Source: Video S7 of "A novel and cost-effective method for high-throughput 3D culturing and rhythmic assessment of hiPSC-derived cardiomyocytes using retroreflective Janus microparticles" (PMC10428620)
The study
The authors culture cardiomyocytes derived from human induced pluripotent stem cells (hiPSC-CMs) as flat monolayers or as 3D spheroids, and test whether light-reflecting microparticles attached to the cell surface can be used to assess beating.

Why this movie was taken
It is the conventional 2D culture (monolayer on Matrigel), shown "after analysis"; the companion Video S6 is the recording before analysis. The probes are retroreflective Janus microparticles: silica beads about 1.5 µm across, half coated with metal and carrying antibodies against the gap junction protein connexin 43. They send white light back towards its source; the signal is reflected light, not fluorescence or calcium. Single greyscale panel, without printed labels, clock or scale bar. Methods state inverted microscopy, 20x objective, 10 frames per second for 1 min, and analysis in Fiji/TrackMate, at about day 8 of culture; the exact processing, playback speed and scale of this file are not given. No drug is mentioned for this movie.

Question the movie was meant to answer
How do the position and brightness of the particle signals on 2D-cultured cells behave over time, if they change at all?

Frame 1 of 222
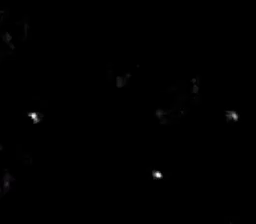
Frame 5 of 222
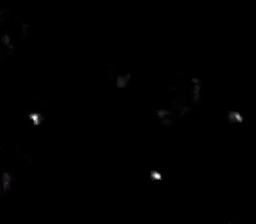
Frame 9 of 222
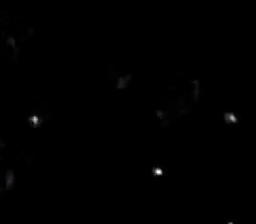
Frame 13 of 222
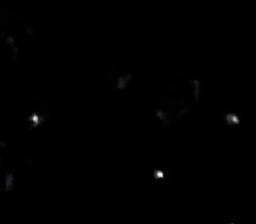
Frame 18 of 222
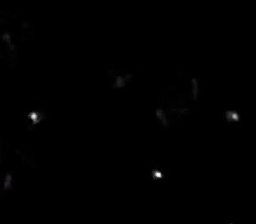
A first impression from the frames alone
Brightness changes most where the sheet moves least sideways. The left site shifts only a little in the plane yet fades to a streak or stub near every sampled contraction peak (frames 7, 76, 145, 214). The right-hand and lower sites travel much further but hardly dim. If the sheet converges around the middle and left, cells that keep their volume should thicken or bulge there, so a bead would move mostly up or down, or tilt, instead of sideways. Brightness could then report out-of-plane deformation that position tracking misses. A left-hand cluster that happens to be more sensitive to angle or focus is an equally simple explanation, since only one site shows the effect.

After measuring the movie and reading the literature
One reflective bead dims with every heartbeat
In one film of a beating sheet of human heart cells, one of three fully visible reflecting bead sites loses about 60% of its light at every beat; why is untested (a tilting bead is the likeliest cause), and the idea that this marks a place where the sheet squeezes together was not supported.

What could not be tested comes first: bead height and orientation were not recorded, so the cause of the dimming is inference.

A cultured heart-muscle sheet carries half-metal beads that send light back to its source. The left bead site fades at contraction in 13 of 13 beats. In the unprocessed companion movie of the same field it drops to 0.41 ± 0.05 of rest (0.32-0.49 in each of 12 beats), while the right and lower sites keep 0.86 and 0.93. That is one of three sites, in one field. Processing exaggerates the effect. The left spot is the least mobile of the three, but several bead-free regions move as little or less, and the supposedly still middle patch moves at least as much as the tissue at the left site.

The light is mostly lost, not spread: 0.41, 0.46 and 0.50 remain in small, medium and large apertures. This disfavours pure defocus without excluding it. Faster spots dim less, which excludes blur. In the average beat, brightness is out of step with the surrounding tissue, which sits at similar places with brightness 1.05 shortly before the stroke and 0.38 at it. I weaken that argument, because the bright spot itself is about 3 pixels away between those moments, tissue fits understate motion near the other two beads, and the relation was not counted beat by beat. Tilt of a direction-sensitive bead is the simplest reading, at about 60%; shadowing by the adjoining round body, or a height change, remains possible.

The convergence idea is not supported. Unmasked flow suggested convergence at left, but its window contains the changing bead. Masked fits give +0.01, -0.045 and +0.05 for three window sizes, so the sign is unstable. The lower-left neighbour converges by about 4% and has no measurable bead; the right site shows similar convergence one frame after the stroke in two of three fits yet keeps 0.94 of its light. The spheroid movies do not show larger swings where motion is smaller: rho +0.19 (13 sites) and +0.73 (19 sites) in raw data.

The source paper already uses blinking as a signal and lists angle dependence as a limitation. Figures 9 and 10 plot displacement and period, not brightness; the images of supplementary Figures S2-S4 could not be opened. Orientation-dependent blinking is established for half-coated beads and laser particles, and uneven, multiphasic contraction of such monolayers on rigid surfaces is published.

Verdict: a genuine beat-locked dimming at a single site, an instance of a known property. What is added is its measured size and its absence at two neighbouring sites.

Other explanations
A. Local convergence thickens the sheet (first reader; about 7%). For: lower-left neighbour converges -0.044 ± 0.013 and -0.037 ± 0.004 at the stroke; L in the widest window -0.045 ± 0.02; unmasked flow -0.13 at L, but that window contains the changing bead. Against: L is +0.01 to +0.05 in the narrower windows. R converges similarly one frame after the stroke (-0.033, -0.039) while keeping 0.94 of its light (its radius-22 fit gives -0.008). The fit control (synthetic -0.10 recovered at 9 of 9 sites) is easy because it warps the same image.
B. Height or focus change without tilt (about 13%). For: retention 0.41/0.46/0.50 with wider aperture and half-width up to 3.7 px. Against: no halo; defocus alone should conserve light unless spread beyond r13.
C. Shadowing or refraction by the round body touching the bead (about 15%). For: visible beside L; brightness tracks downward spot displacement. Against: nothing dark is seen crossing the spot.
D. Motion blur (under 3%). D moves faster and falls only to 0.83.
E. Processing, saturation, codec or lamp flicker as the whole cause (under 2%). Dip is in the raw file; R and D do not share it.
F. A general inverse motion-brightness rule (under 2%). Three sites; not found in either spheroid set.

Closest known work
Nearest: PMC10428620 (source, opened in passages): same beads, cells and film; already states blinking and angle dependence. Left as new: only the count and size of the dip at one site beside two sites that barely dim. 
PMC6427369 (opened): half-gold fluorescent beads blink as they rotate; free Brownian beads, no cells. 
PMC7835369 (opened): direction-dependent laser particles fluctuate in intensity with orientation in cells; not beat-locked. 
PMC6517456 (opened): same group's RJP DNA assay; no orientation dynamics in passages read. 
PMC9299844 (opened): hiPSC-CM monolayers on rigid surfaces contract heterogeneously and multiphasically; no beads. 
PMC10487756 (opened): AFM vertical and lateral forces of iPSC-CMs correlate (r 0.85-0.98, 3 cells); force, not height or brightness. 
PMC11157657 (opened): about 40 nm vertical displacement of a membrane under hiPSC-CMs; substrate, not surface beads. 
PMC10643565 (listing only): 3D contractility of CM clusters.

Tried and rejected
Threshold/saturation: dip survives in raw S6. Blur: D faster, dims little. Lamp flicker: not shared by R and D, which instead fade slowly over the film while L does not. Simple defocus: disfavoured, not excluded. Convergence at L: apparent when unmasked, sign unstable when masked. Inverse motion-brightness rule: rho -1 at n = 3 in this film means nothing; spheroids +0.35 (p 0.27) and +0.60 (p 0.007) processed, +0.19 and +0.73 raw. The positive values may be inflated by weak sites and moving edges, so no positive law is claimed. 'Same position, different brightness': dropped as a firm claim, because the bead spot differs by about 3 px between the compared phases. Spot shift relative to tissue as tilt evidence: dropped.

